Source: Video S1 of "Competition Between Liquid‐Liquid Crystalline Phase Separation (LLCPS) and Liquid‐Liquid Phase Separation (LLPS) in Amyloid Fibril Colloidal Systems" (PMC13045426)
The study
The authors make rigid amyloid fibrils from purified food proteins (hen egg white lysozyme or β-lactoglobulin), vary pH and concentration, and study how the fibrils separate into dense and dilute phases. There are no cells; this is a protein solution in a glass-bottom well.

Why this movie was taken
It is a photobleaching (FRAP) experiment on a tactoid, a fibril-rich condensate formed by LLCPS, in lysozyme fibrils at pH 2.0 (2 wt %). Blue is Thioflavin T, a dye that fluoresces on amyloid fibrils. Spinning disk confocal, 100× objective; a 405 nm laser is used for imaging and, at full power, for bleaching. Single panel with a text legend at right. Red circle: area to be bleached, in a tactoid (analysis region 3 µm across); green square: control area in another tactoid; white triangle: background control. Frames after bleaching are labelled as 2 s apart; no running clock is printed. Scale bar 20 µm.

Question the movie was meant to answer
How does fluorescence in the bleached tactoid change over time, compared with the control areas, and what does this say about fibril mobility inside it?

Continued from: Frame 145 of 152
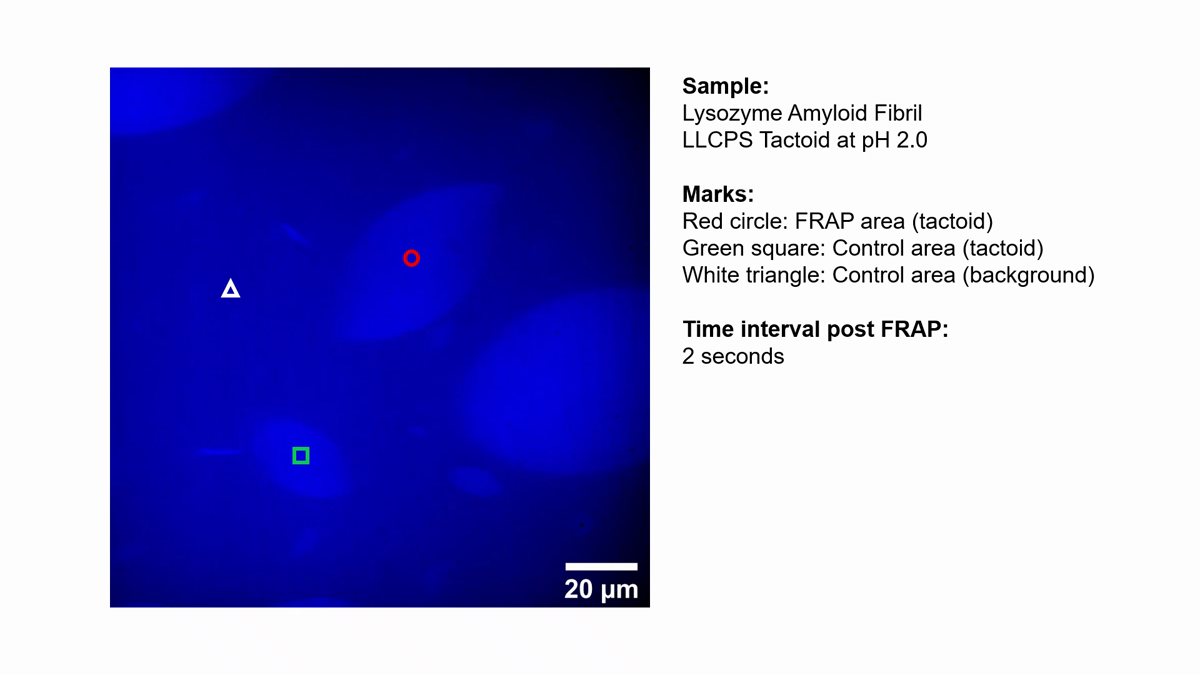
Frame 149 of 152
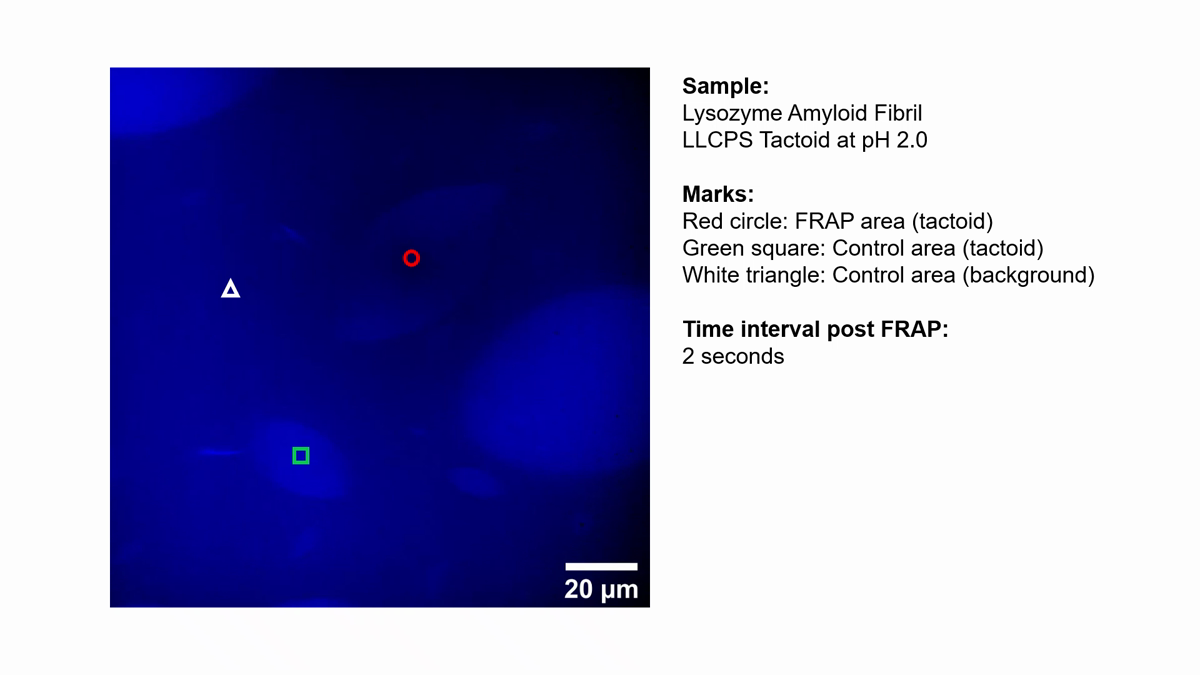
The bleach of the target tactoid is shown a second time, and it is the same event. Target, tips, flanks, control tactoid and large neighbour all have the Thioflavin T fluorescence they had in frame 71, and the slivers sit in the same places. A true second pulse on a partly recovered tactoid would not reproduce the first in every detail, so this frame gives no evidence that the fibril phase survived repeated bleaching.

The replay shows the pattern again: the loss is deepest at the target, falls off smoothly across the tactoid boundary into the dilute phase and the facing side of the large neighbour, and leaves the pointed outline in place. A loss that ignores phase boundaries points to light acting on dye over a wide area, rather than to fibrils leaving or dissolving.

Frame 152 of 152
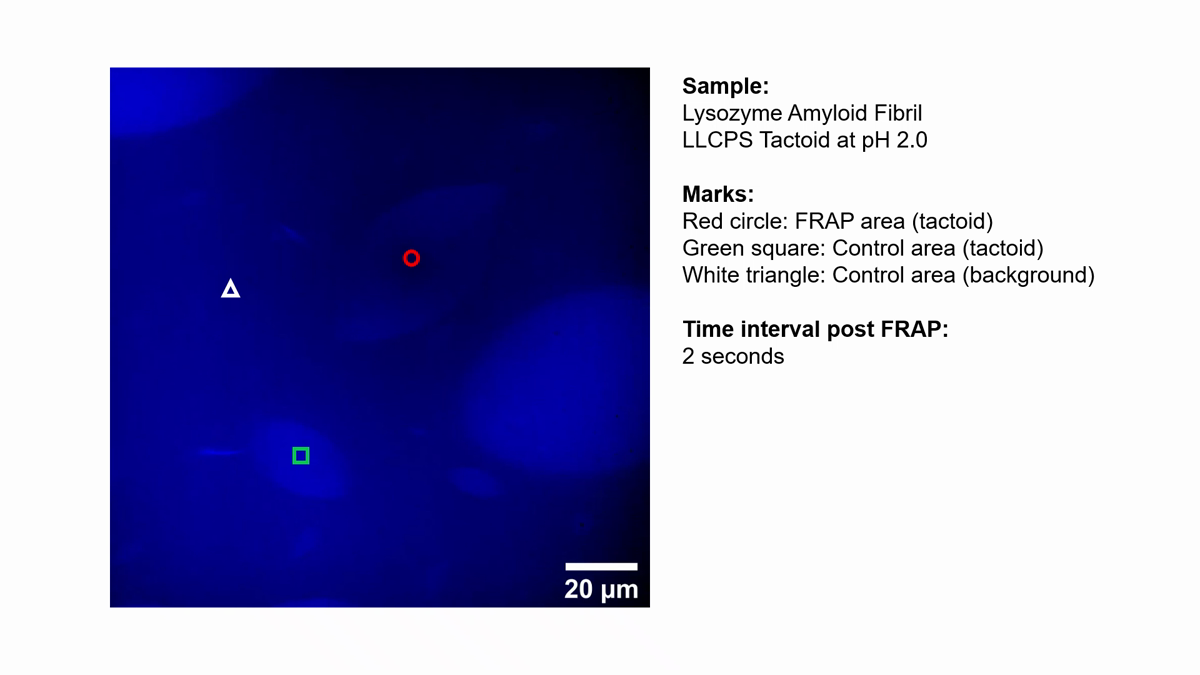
The bleached tactoid does not change, because frames 149 to 152 hold one image: the first one after the bleach, already shown at frames 71 to 74. Its dark centre and faint tips therefore do not show that Thioflavin T fluorescence is slow to return. In the real sequence the next image, 2 s later, already had the target up from 30% to about 45% of its starting signal.

That quick first step leaves open both a dye dark state that clears within seconds and rapid exchange with unbleached dye. The movie stops here without new information, so the evidence for exchange rests on the single run of about 30 s. It shows renewable fluorescence in a tactoid that keeps its shape, but does not establish how much the fibrils themselves move.

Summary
Rigid lysozyme fibrils coexist here as fibril-rich tactoids and a dilute phase that probably still holds fibrils. Crowding probably aligns the rods; the pointed spindles fit nematic order. Frames 1 to 70 hold what is practically one image, so they show only the starting state. At frame 71 the pulse has removed about 70% of the Thioflavin T fluorescence at the target, with losses over tens of micrometres, while the outline stays intact; the control tactoid falls to about 81%. Each later image, 2 s apart, stays on screen for about 4.3 frames, so the recovery seen in frames 71 to 139 lasts about 30 s. The target rises from 30% to 52% of its starting signal at 4 s (frame 80), 70% at 14 s (frame 101), 72% at 22 s (frame 121) and 74% at 30 s (frame 136). Frames 140 to 152 replay the start and the same bleach, and are not a second experiment.

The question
The target tactoid recovers quickly and incompletely. Half of the visible recovery returns in about 4 s, with a slow tail still running at 30 s. The control tactoid loses nearly a fifth in the bleaching step and is then steady to within 2%. Corrected against it, the target ends near 88% of its starting ratio, having regained roughly 80% of its relative loss; these are displayed intensities without background subtraction. This shows that the signal inside the tactoid is exchangeable or reversibly darkened. Fibril mobility is not established: Thioflavin T can unbind and rebind, or leave a dark state, while fibrils stay still, although some fibril motion may contribute.

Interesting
First, recovery keeps nearly the same pace everywhere near the bleach. The half-time is about 3 to 4 s at the target, the flanks, the tips and in the dilute phase, out to about 30 µm. Sideways diffusion near 1 µm² per second cannot reproduce this, and mobility limited by crowded, aligned fibrils should differ between phases and along the axis. Dye renewal in both phases is more likely, from free dye, from outside the focal plane, or by dark-state recovery. Confidence is moderate that fibril transport is not the main source; covalently labelled fibrils and varied free dye would test it.

Second, the in-plane signal over the whole field rises by about 12% after the bleach, so redistribution within the view is not enough. Either dye enters from outside it, or darkened dye switches back on. In other work Thioflavin T on fibrils recovered under 405 nm light (PMC11299178), the wavelength used for imaging here. Confidence is low as to which; changing the imaging light dose, or bleaching dye trapped in a rigid film, would separate them.

Third, the sliver about 10 µm long drifts about 1.7 µm during recovery without turning by more than a few degrees, while the target tactoid moves less than 1 µm. A free rod in water should turn by some 30° in that time. A viscous, fibril-rich surrounding phase that flows slowly fits better than attachment to the glass. Confidence is moderate for restraint, low for its cause; tracer beads at several heights would test it.

